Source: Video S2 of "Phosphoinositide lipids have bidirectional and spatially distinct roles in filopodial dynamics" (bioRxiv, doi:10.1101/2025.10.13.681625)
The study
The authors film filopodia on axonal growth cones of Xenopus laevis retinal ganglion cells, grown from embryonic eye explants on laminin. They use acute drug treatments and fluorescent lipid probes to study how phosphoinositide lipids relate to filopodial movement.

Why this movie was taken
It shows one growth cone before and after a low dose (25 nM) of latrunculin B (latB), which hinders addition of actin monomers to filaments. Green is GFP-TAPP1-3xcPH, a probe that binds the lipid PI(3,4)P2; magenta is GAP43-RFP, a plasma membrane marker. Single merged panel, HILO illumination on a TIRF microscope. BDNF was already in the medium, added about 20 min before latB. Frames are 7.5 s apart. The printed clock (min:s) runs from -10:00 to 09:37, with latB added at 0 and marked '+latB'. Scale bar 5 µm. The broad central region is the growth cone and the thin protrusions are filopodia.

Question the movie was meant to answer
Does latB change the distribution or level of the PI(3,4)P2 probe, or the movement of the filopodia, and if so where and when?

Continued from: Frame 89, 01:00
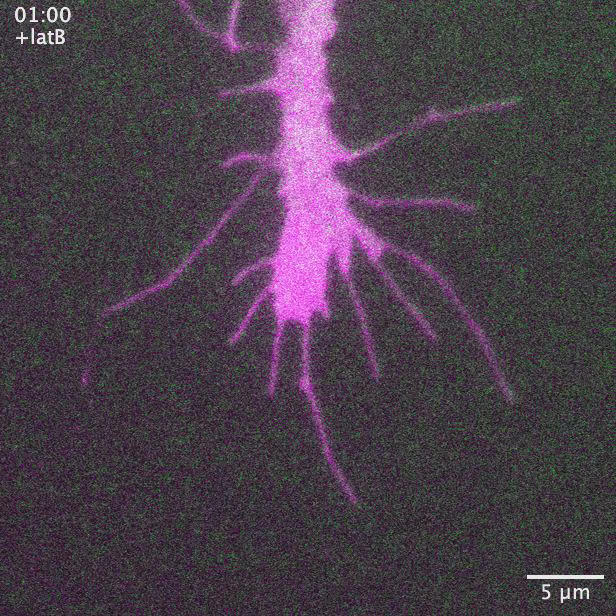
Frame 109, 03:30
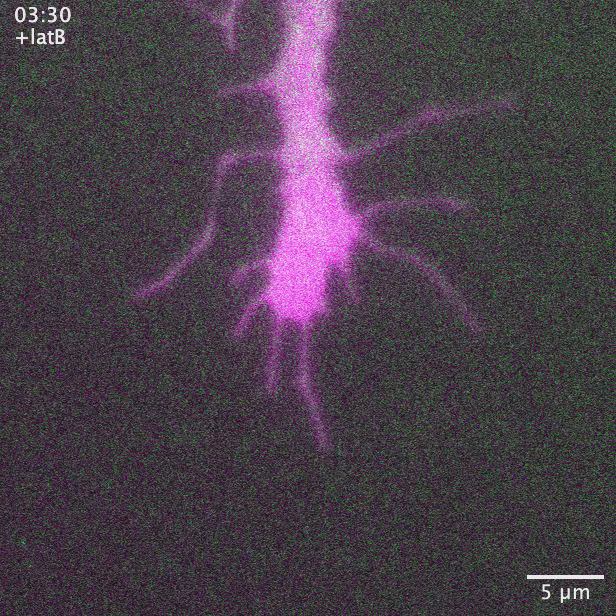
Under latB the growth cone is losing filopodial length on several sides, but unevenly and with delays, while other filopodia hold. The longest front filopodium stalls until about 02:08, then shortens just over 3 µm by 03:07. The outer front-corner one holds until 02:37, creeps back about 1 µm by 03:00, then loses over 3 µm within a single 7.5 s interval. That is too abrupt for gradual disassembly alone, so an adhesion to laminin probably gave way and the end recoiled. Of its inner neighbours, one shortens about 5 µm and the other fuses with it from the base, leaving a side branch that is gone by 02:30. Monomer addition probably now falls below retrograde flow, and bundles zipper together.

Assembly is not abolished: a short flank filopodium sends out about 5 µm by 02:08 and loses it by about 02:45. The long bent filopodium, its separate tip piece gone by 01:15, joins its base onto this one by 01:53, probably also by zippering.

No tip shows a clear TAPP1 spot in any frame, not even the extending one, while axonal TAPP1 falls by less than a tenth. Tip PI(3,4)P2 is therefore probably reduced, and bleaching is an unlikely reason. The tips lose it while they can still grow and retract by several micrometres. The flank web collapses into a more compact body.

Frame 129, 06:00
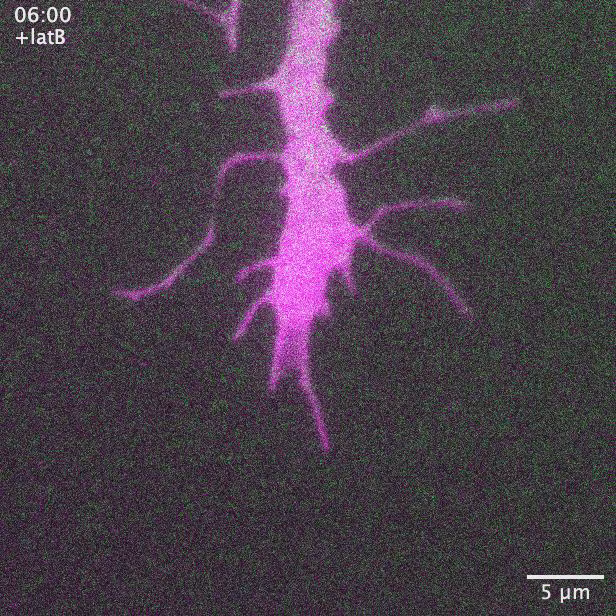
Under latB the growth cone has moved from widespread retraction to a mostly stalled state: most filopodial tips, including the longest front one, barely move for 2.5 min, far less than before the drug. The outer front-corner filopodium loses about 1 µm by 04:08, then holds. At its root, it and the straight flank filopodium are drawn onto one short shared stalk by about 03:45, probably by zippering. Monomer addition may now roughly balance a slowed retrograde flow, although stable adhesion to laminin could also hold the bundles.

Assembly is still possible. The long bent flank filopodium gains nearly 2 µm between 03:52 and 04:22, stalls until 05:07, then draws back about 1 µm as its end bends. A tiny spur at its bend appears by 04:45 and is gone by 06:00. Between 05:37 and 06:00, membrane fills about 3.5 µm between two front bundles whose tips stay still, probably through residual branched actin assembly. This new sheet carries plenty of GAP43 but only about half the TAPP1, relative to GAP43, of veils before the drug.

TAPP1 forms no clear tip spot in any frame, and the bent filopodium extends without one. Tip PI(3,4)P2 still seems reduced. The axon remains about as TAPP1-rich as before latB, so photobleaching is not a sufficient explanation.

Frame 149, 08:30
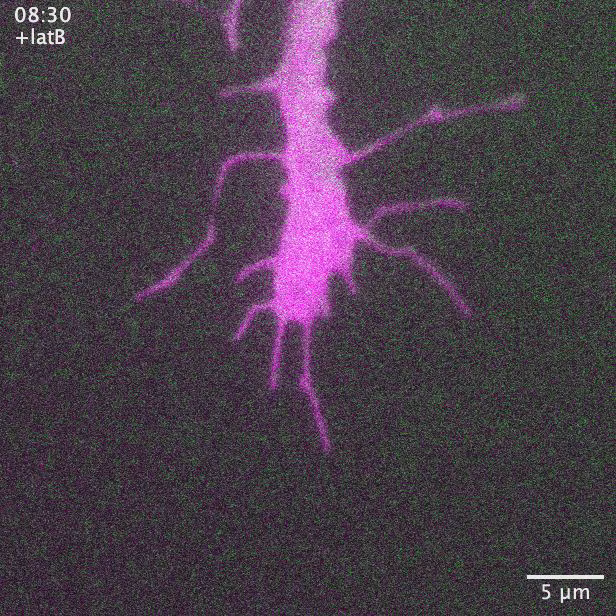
Under latB the growth cone remains mostly stalled, but it cannot keep the membrane it had spread between the two front bundles. That web reaches almost to the tip of the shorter bundle at 06:08–06:15, then draws back more than 3 µm by 06:52, after which the edge changes little. Both bundles stay separate and their tips still, so the filling was a brief lamellar sheet, not the bases joining. Its actin was probably disassembled or carried rearward faster than monomer addition could replace it. The bundles are probably spared by slower turnover and adhesion to laminin.

The long bent flank filopodium loses its curled end, about 1.5 µm, mostly by 07:15, then stalls. Two others change shape without moving their tips: a front-corner filopodium bows near its base from about 08:00, and one opposite-flank filopodium develops a kink near its base by 08:30. Bundles pinned distally may be buckling or being pulled sideways as the cone's edge shifts.

TAPP1 forms no clear tip spot in any frame, so tip PI(3,4)P2 still seems low alongside suppressed motility. The probe in the axon is down only about a tenth, so bleaching alone cannot account for this.

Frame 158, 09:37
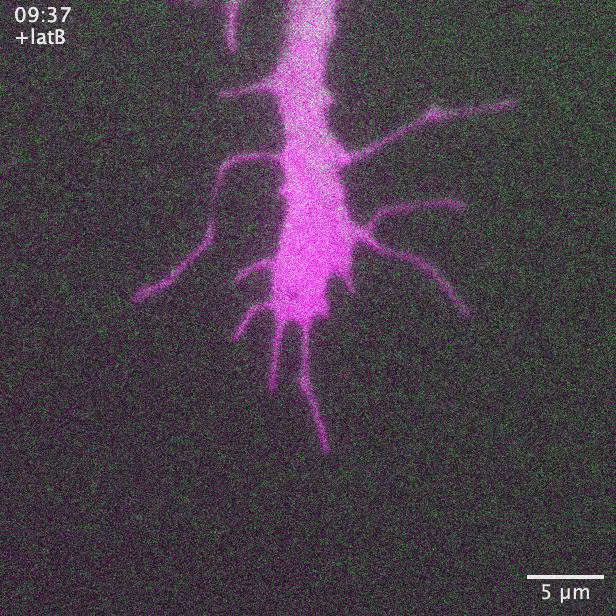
Under latB the growth cone ends the movie almost motionless. The long bent filopodium, the front bundles and the edge between them hold their places, and only the distal flank filopodium opposite may shorten, by about 0.5 µm. The kink near another opposite-flank filopodium's base straightens by 08:45 while its tip stays put, so it was a brief slack or sideways tug in a persistent, probably laminin-anchored bundle. The bowed front-corner filopodium keeps its new shape. Filament turnover has probably slowed, since suppressed assembly alone should let retrograde flow shorten the bundles.

TAPP1 still forms no clear tip spot, although it remains visible in the axon and proximal cone, only about 15% dimmer than before latB. In this one cell the order is clear: the last tip spot is seen at 00:22–00:30, retraction runs on to about 03:07, and stalling comes only after that. Loss of tip PI(3,4)P2 is therefore not a consequence of stalling. It may instead need active actin assembly at tips, which latB curbs first. Two cautions remain. Clear spots had already thinned to two tips in the last two minutes before latB, and the absence of a washout or vehicle control in this movie leaves cause unproven.

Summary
Retinal growth cone filopodia probably lengthen when barbed-end actin assembly outpaces retrograde flow, and shorten when it lags. Branched actin probably pushes the veils between them. From –10:00 to 00:00, in BDNF, the cone remodels constantly. Individual filopodia extend, stall and retract by 1–5 µm independently, while veils fill and withdraw. TAPP1 forms transient tip spots on extending, stalled and some retracting filopodia, so PI(3,4)P2 is no simple speed gauge. Much of the veil is lost before latB, and clear tip spots thin from most tracked filopodia to two in the last two minutes.

After latB, several filopodia shorten together in the first minute, and the last clear tip spot is at 00:22–00:30. Uneven retraction continues to about 03:07, in one case as a 3 µm recoil within 7.5 s. Assembly is not abolished: a flank filopodium sends out about 5 µm by 02:08, another gains nearly 2 µm by 04:22, and a TAPP1-poor web forms by 06:00 but is gone by 06:52. From about 04:00 most tips barely move, and by 09:37 the cone is compact and nearly still. Low monomer supply probably first tips bundles toward retraction, then leaves slow turnover.

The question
Yes for this cell, in two steps. First the probe's distribution changes: tip spots, present on one or more filopodia through most of the baseline, are never clear after 00:30 in any frame. TAPP1 remains in the axon and proximal cone, falling only about 15% by the end, so clear loss is confined to tips and bleaching cannot account for it. Nor can focus, since TAPP1 spots stay equally compact when GAP43 blurs. Movement changes later. Tracked tips travel about 1.6–3.2 µm/min before latB and still about 2 µm/min for the first two minutes, now largely retracting, then about 1 µm/min until 04:00 and under 0.3 µm/min afterwards. PI(3,4)P2 is thus lost from tips before stalling. In the paper's other movie, an untreated growth cone still has TAPP1 tip spots after 4 min. But spots here were already becoming rarer before the drug, total PI(3,4)P2 cannot be judged from a merged image, and one cell without vehicle control or washout cannot prove that latB caused either change.

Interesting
1. The front-corner filopodium gained strong tip TAPP1 as retraction ended (–05:30), then grew more than 4 µm with a weaker, intermittent spot. The longest front one grew in two bouts, each with a spot, and lost it in the pause between (–03:30 to –03:15). PI(3,4)P2 may prime or accompany growth. Confidence is low, because other tips regrew without spots or kept spots while stalled. Cross-correlating tip signal with velocity in many filopodia, and acutely depleting the lipid, would test this.

2. Bends in the longest front filopodium and two lateral ones keep nearly the same positions from –10:00 to 09:37, while some distal segments grow and shrink. They are probably laminin adhesions that outlast tip turnover. The fixed positions are clear, the cause only moderately likely. Imaging paxillin or talin, or blocking integrins, would test it.

3. Under latB, neighbouring filopodia merge from their bases (01:00–03:45), and the long bent one slides its base along the axon and onto another. Bundles may zipper together as supporting veil is lost. Confidence is moderate, since similar merging occurred at baseline. Labelled F-actin and fascin, with vehicle controls, would show whether bundles join and whether latB promotes it.

